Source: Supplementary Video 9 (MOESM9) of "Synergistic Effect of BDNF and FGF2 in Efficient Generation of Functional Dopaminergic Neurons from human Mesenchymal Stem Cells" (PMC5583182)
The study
The authors take human mesenchymal stem cells from bone marrow, adipose tissue and dental pulp, culture them for 12 days in a neuronal induction medium with FGF2, with or without BDNF added on day 9, and compare their shape, marker expression and calcium responses with uninduced cells.

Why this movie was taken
It is one of nine recordings, one per cell source and treatment. This one shows dental pulp cells induced with FGF2 plus BDNF. Cells were loaded with Fura red AM, a ratiometric calcium dye, and recorded on a confocal microscope at 488 and 457 nm for 3 min; the ratio of the two signals was plotted. Baseline was recorded first, then 50 mM KCl was added to depolarise the cells. Single panel; fluorescence appears green to blue over a grey background. Which colour is which wavelength, the moment of KCl addition, the frame interval and the scale are not given for the video.

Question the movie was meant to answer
Does the calcium signal in these cells change during the recording in which KCl is added, and if so, when, where and how?

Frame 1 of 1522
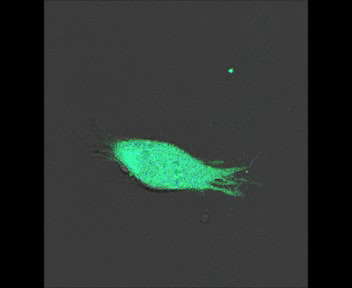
This single dental pulp stromal cell, induced with FGF2 and BDNF, is the whole preparation, so any response will be one cell's own, with no visible neighbours to signal to it. It has a broad, tapering body, with branched processes at one end that carry dye and finer, nearly dye-free filaments at the other. These could be neurite-like extensions, but retraction fibres left by a shrinking fibroblast-like cell would look similar, so shape alone does not prove neuronal identity.

At rest, such cells hold cytosolic calcium near 100 nM by pumping it out and into the endoplasmic reticulum. Raising potassium to 50 mM should depolarise the membrane; if the cell has functional voltage-gated calcium channels, calcium would enter, perhaps amplified by store release. Fura red loses emission excited at 488 nm when it binds calcium, while the 457 nm signal changes little or rises, so the ratio matters more than brightness.

The cell is presumably at baseline now. Esterases have trapped dye throughout the body and into the branched processes, which suggests an intact membrane. The stronger signal near the blunt end may reflect thickness or dye-rich organelles, possibly around the nucleus, and cannot yet be read as higher calcium.

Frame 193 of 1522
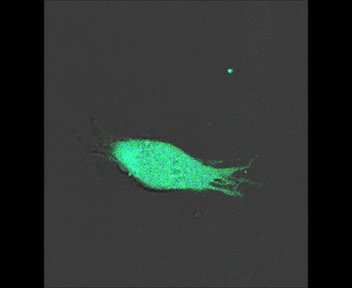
The cell holds its calcium steady over roughly the first eighth of the recording, as expected for a resting cell whose pumps balance a small leak. The dye signal in the body and branched processes keeps much the same mix of the two channels. The slightly more speckled mid-body is no larger than the fluctuation from moment to moment, so I see no wave, spike or local flash. Undifferentiated mesenchymal stem cells often show slow spontaneous calcium oscillations in other work; none is visible here, though the interval is short and small changes would be lost in the merged image.

The stronger patch at the blunt end stays in place, which favours a thick or dye-rich region over a calcium transient. The cell also keeps its outline and processes, with no sign of contraction or dye loss. Probably KCl has not yet reached it, but a depolarised cell lacking functional calcium channels could look the same.

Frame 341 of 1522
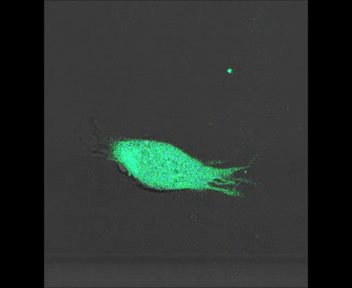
The cell is still holding its calcium near rest: the mix of the two Fura red channels in the body, the blunt end and the branched processes varies only by the flicker seen between neighbouring moments. No wave or local rise begins in the processes or the body, and the outline and attachments stay put, so neither calcium entry nor contraction is visible. The longer quiet stretch makes frequent, large spontaneous oscillations less likely in this cell, and gives a stable baseline for judging a later response.

One cue may matter for timing. The transmitted-light background shifts in a band well away from the cell just now, which could mean that the bath or light path was disturbed, perhaps by a pipette bringing KCl. If the scan runs down the field, the cell was imaged before this disturbance, so its unchanged signal here would not yet count as a failure to respond. Whether KCl has arrived remains a guess.

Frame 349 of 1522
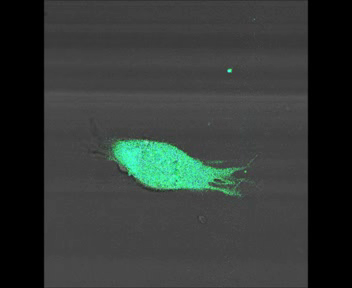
The cell still shows no clear calcium response, although the fluid around it is now probably being disturbed. The uneven transmitted light has spread from a distant band to the whole field, and a loose particle beside the cell shifts toward the branched-process end while the cell stays put. Together these strengthen the earlier guess that solution is being added, though mechanical disturbance alone could do the same and neither shows that potassium has risen at the membrane.

The blunt end looks slightly shifted in its two-channel mix, but no more than the usual flicker, and no rise spreads through the body or processes. Voltage-gated calcium entry normally starts within milliseconds of depolarisation, yet KCl must first mix to the cell and bulk calcium must then build up, so this short interval cannot count as non-response. The body and dye-filled processes remain attached and filled, without contraction or leakage; the dye-poor filaments fade only as background contrast changes, which does not show retraction.

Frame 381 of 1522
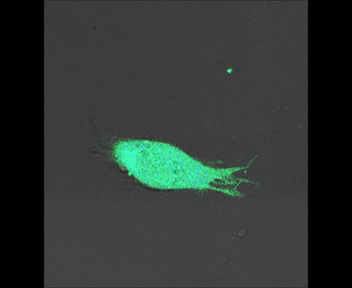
The cell's body has not raised its calcium clearly, but its dye-filled processes have begun to change. Over roughly 4 s, if playback is even, the fine branches brighten by about a third in the brighter Fura red channel and look crisper, while their two-channel mix barely moves. A calcium rise should push the two channels apart, so a shift of the focal plane toward these thin processes is likelier.

The disturbance around the cell is not over. The loose particle is swept past the branched processes within about a second and then creeps partly back, which fits one brief pulse of fluid. The transmitted light is brighter than at baseline and still uneven from scan to scan. If that pulse was KCl, there has been time for voltage-gated entry to begin once potassium reaches the membrane, yet the body stays close to its flicker; slow mixing or a small, delayed rise remains possible.

A dim, rounded area starts to show in the dye of the upper body beside the blunt-end patch. It coincides with one of a row of faint rounded bodies visible in the cell since the start, probably vesicles or vacuoles, so refocusing has more likely revealed it than created it.

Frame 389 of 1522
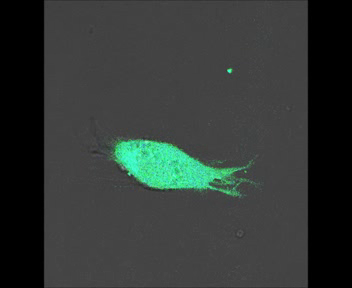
The cell still shows no calcium rise in its body that stands out from flicker. Over this interval, about 1 s if playback is even, the two-channel mix does not shift together across the body, and no front spreads from the blunt end or the branched processes. The processes keep the brightness they gained just before, without a change of mix, so they give no sign of leading a calcium wave. Slow potassium mixing or few functional channels could both explain the quiet body.

The transmitted light rises again across the whole field, so the bath or light path has not yet settled and a small dye change now would be hard to trust.

The dim rounded area in the upper body persists, with fainter dim spots nearby that match the row of rounded bodies seen at rest; they are probably vesicles or vacuoles that contain little dye. The dye-poor filaments at the blunt end are clear again, which supports the earlier view that they had lost contrast rather than retracted. The cell stays attached and filled with dye, so the disturbance has not visibly damaged it.

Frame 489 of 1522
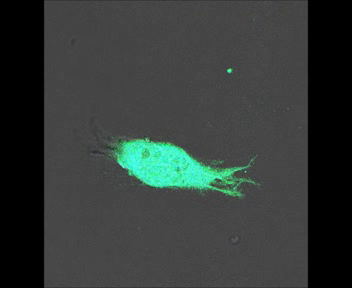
The cell now shows its first sustained change in body dye signal, possibly the start of a calcium rise. It climbs out of the flicker by about 48 s, some 8 s after the disturbance if playback is even, and then grows steadily. By the end of this interval the weaker Fura red channel has gained about a third in the mid-body while the brighter one gains under a tenth and increasingly clips at its ceiling. The branched processes brighten too, by about a quarter, but both channels rise together there and the mix hardly moves. Where neither channel clips, a given brightness still has its resting mix, so clipping could create much of the apparent shift in the body.

The cell's transmitted-light texture also changes along the same time course, so the focal plane or the cell's height is shifting. A slow calcium rise, through sparse channels, slow mixing or store release, remains possible. The fluorescent speck away from the cell stays similar, which argues against a general gain change but not against refocusing.

The dye-poor round bodies sharpen, as a focus shift would produce. A small bump emerges on the upper edge where a bright spot lay from the start, so it may be an existing surface structure, although an early bleb is possible. Dye begins to draw in from the blunt end.

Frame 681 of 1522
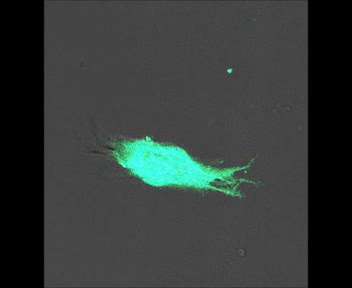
The cell extends the slow change into a sustained one. The weaker Fura red channel keeps climbing across the mid-body, to about 65% above rest, and levels off near 72 s if playback is even, about 30 s after the disturbance. The brighter channel is now clipped over most of the body, so it cannot show the fall or rise that would reveal the true ratio. In the branched processes, which are not clipped, the earlier gain in brightness is mostly kept with nearly the resting mix. If calcium has risen, steady entry through slowly inactivating L-type channels, leak or store-operated entry could sustain it, but the unclipped regions do not support a large rise.

The transmitted view of the cell changes over the same seconds and settles at the same time, so refocusing or thickening of the body is at least as good an explanation. Dye recedes from the blunt end by about a tenth of the body's length, leaving a dim fringe, while the round dye-poor bodies fade into the brightening body. Actomyosin contraction could draw cytoplasm inward, and the focus shift could mimic it.

The upper bump becomes distinct early, then persists with a rim and a slightly dimmer centre. The cell still retains its dye, so gross membrane rupture is unlikely.

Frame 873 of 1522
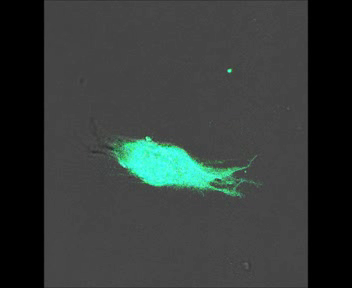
The cell has reached a plateau: over about 23 s, if playback is even, the body holds its shifted Fura red mix with no clear further spread, reversal or oscillation. If this is calcium, entry and clearance by pumps and exchangers have probably come into balance at a higher level, as sustained depolarisation with slowly inactivating channels, or store-operated entry, would allow. A merged signal near saturation could hide a modest further rise or decline, so a flat appearance does not prove constant calcium.

The change in shape has also stalled. The dim fringe at the blunt end, the branched processes and the anchoring filaments stay in place, so the dye signal and shape settle together and still cannot be separated as causes. The small upper bump neither grows nor retracts; a bleb typically cycles within a minute or two, so a stable bulge or attached vesicle is also possible. Retained dye argues against membrane rupture.

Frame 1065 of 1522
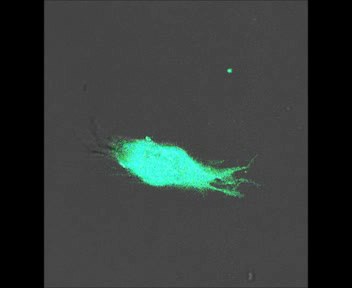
The cell keeps its Fura red signal at the shifted level for another 23 s or so, if playback is even, making the plateau at least 45 s long with no visible recovery or oscillation. In neurons, high KCl can also hold calcium raised for as long as it is present (PMC7711227), so a plateau neither proves nor excludes a neuron-like response. If calcium is truly raised, lasting influx is likelier than a single store release, which would normally decay as pumps clear it. The clipped channel in the body still prevents a reading of the true ratio, and a steady focal plane on a thicker part of the cell would look just as flat.

The blunt end also stays settled: its dim fringe, the bright body edge and the filaments beyond hold their positions and brightness, so there is no sign of continuing contraction. The branched processes stay attached and lose only a little signal with no change of mix, which slow bleaching could explain. The small upper bump persists unchanged, which favours a stable bulge or attached vesicle.

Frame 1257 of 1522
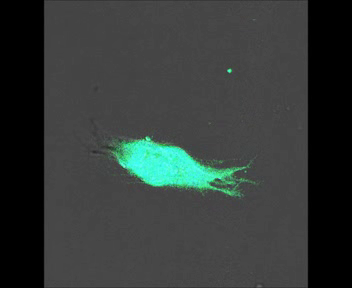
The cell keeps its Fura red signal at the shifted level, so the plateau now lasts at least 68 s if playback is even, with no clear recovery, second rise or oscillation. Faint mottling in the upper body comes and goes within the usual flicker, so it is not evidence that calcium has begun to fall. If calcium is truly raised, the cell is probably still admitting it as fast as its pumps and exchangers remove it. Nothing here would prompt recovery if KCl remains in the bath, and the slow drift of loose particles gives no sign of a washout. Clipping of the dye signal, altered cell thickness or a lasting focus shift could still produce the same flat signal.

The blunt end holds its place, and the branched processes and small upper bump also persist. The cell keeps its dye, which argues against progressive contraction or membrane rupture.

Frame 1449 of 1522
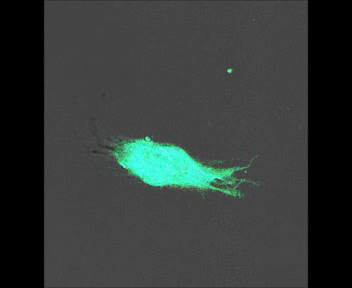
The cell still holds its shifted Fura red signal, making the plateau at least 90 s long if playback is even. Mid-body mottling stays within the flicker, and neither recovery nor oscillation appears, although the clipped channel could hide a decline. The weaker channel slips by only a percent or two, too little to call calcium recovery. If calcium is raised, continued entry balanced by clearance would fit, but a settled change in focus or thickness would fit equally well. The loose particle near the anchoring filaments only drifts slowly, giving no sign of a washout that would let the membrane repolarise.

The small bump on the upper edge keeps its rim and slightly dimmer centre. Its stability over more than a minute favours an attached vesicle or a bulge containing a vacuole over a bleb that is expanding or retracting, although the rim could also be refraction at its edge. The blunt-end fringe, fine branches and dye-poor filaments show no clear change, so nothing suggests renewed retraction or another shift of focus.

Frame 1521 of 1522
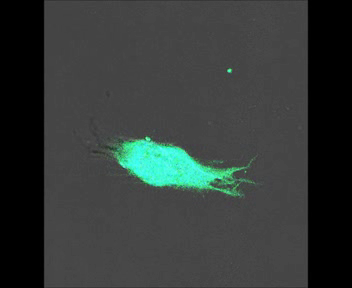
The cell ends the recording without recovering: its body keeps the shifted Fura red signal through these last 9 s or so, giving a plateau of about 100 s if playback is even. The branched processes, blunt-end fringe, anchoring filaments and upper bump hold their positions, and the cell keeps its dye.

Across the movie, this cell had a quiet baseline. After the probable KCl addition its branches brightened within a few seconds and its body followed with a slower, lasting rise. Only the body shifted its two-channel mix strongly, and there the brighter channel clips; unclipped regions kept nearly their resting mix at any given brightness. The cell's transmitted view changed along the same time course as the body's dye. Sustained depolarisation driving calcium entry is therefore possible, but refocusing, cell thickening and channel clipping could account for much of what is seen. No sharp spike appeared, and a plateau alone does not establish neuron-like excitability. The channels could be tested by blocking L-type entry or removing external calcium, and the rise itself by plotting an unclipped ratio at a locked focus.

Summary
This single dental pulp cell holds trapped Fura red in its body and in the branched processes at one end, while dye-poor filaments anchor the other end. Raised potassium should depolarise it and open any voltage-gated calcium channels, while pumps, exchangers and stores limit the rise. Times assume even playback over 3 min. The cell stayed quiet for about 40 s, without oscillations. Near 40 to 41 s (frames 341 to 349) the bath was disturbed, probably by KCl addition; the transmitted light kept changing until about 48 s and then stayed brighter. The branches brightened first, by about a third at 45 s. The body followed from about 48 s, was clearly changed by 58 s (frame 489), levelled off near 72 s and held to 180 s. Over the same seconds the cell's transmitted texture changed and then settled, and dye receded from the blunt end. The cell kept its dye and attachments. Lasting calcium entry balanced by clearance would fit, but so would a focus shift or cell thickening.

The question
Partly. The dye signal does change after the probable KCl addition, slowly and lastingly, in both body and branches. In the mid-body the weaker channel gains about 65% and the brighter one about 13% before clipping. The movie does not prove a calcium rise. Calcium binding should lower the 488 nm-excited signal relative to the 457 nm one, yet both channels rise, and where neither clips the mix at a given brightness stays as it was at rest. The strong mix shift is confined to the clipped body, and it follows the same time course as the change in transmitted view. The moment of KCl addition is inferred from the disturbance. The dental pulp comparison is weak: the uninduced and FGF2-only recordings look identical in every frame compared. In that recording one cell also brightened by about a quarter after a similar disturbance, with little change of mix, while the focus shifted, and then dimmed to half its starting signal. One cell without a mock addition cannot show that KCl or induction caused the change.

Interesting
First, dye recedes from the blunt end by about a tenth of the body's length while the filaments beyond stay anchored (about 51 to 72 s), then stops. Actomyosin tension, perhaps calcium-driven, could draw cytoplasm inward. I am fairly sure the bright edge moves, but unsure of the cause, because the focus changes at the same time. A z-stack with a volume dye, with and without a ROCK or myosin inhibitor, would separate contraction from focus drift.

Second, a row of rounded bodies lies in the cell from the first frame. They show as dye-poor shadows after the disturbance, most strongly around frames 490 to 560, and then mostly fade. They are probably vesicles or vacuoles revealed by the focal shift, rather than made by osmotic stress. A membrane or lysosome dye with a locked focus would test this.

Third, a small bump on the upper edge emerges by about frame 489, where a bright spot lay before, and then lasts about two minutes. It could be an attached vesicle or a stable bulge brought into focus, or a stalled bleb. I am fairly sure it persists, but not of its identity. Membrane and actin markers imaged in 3D would help.

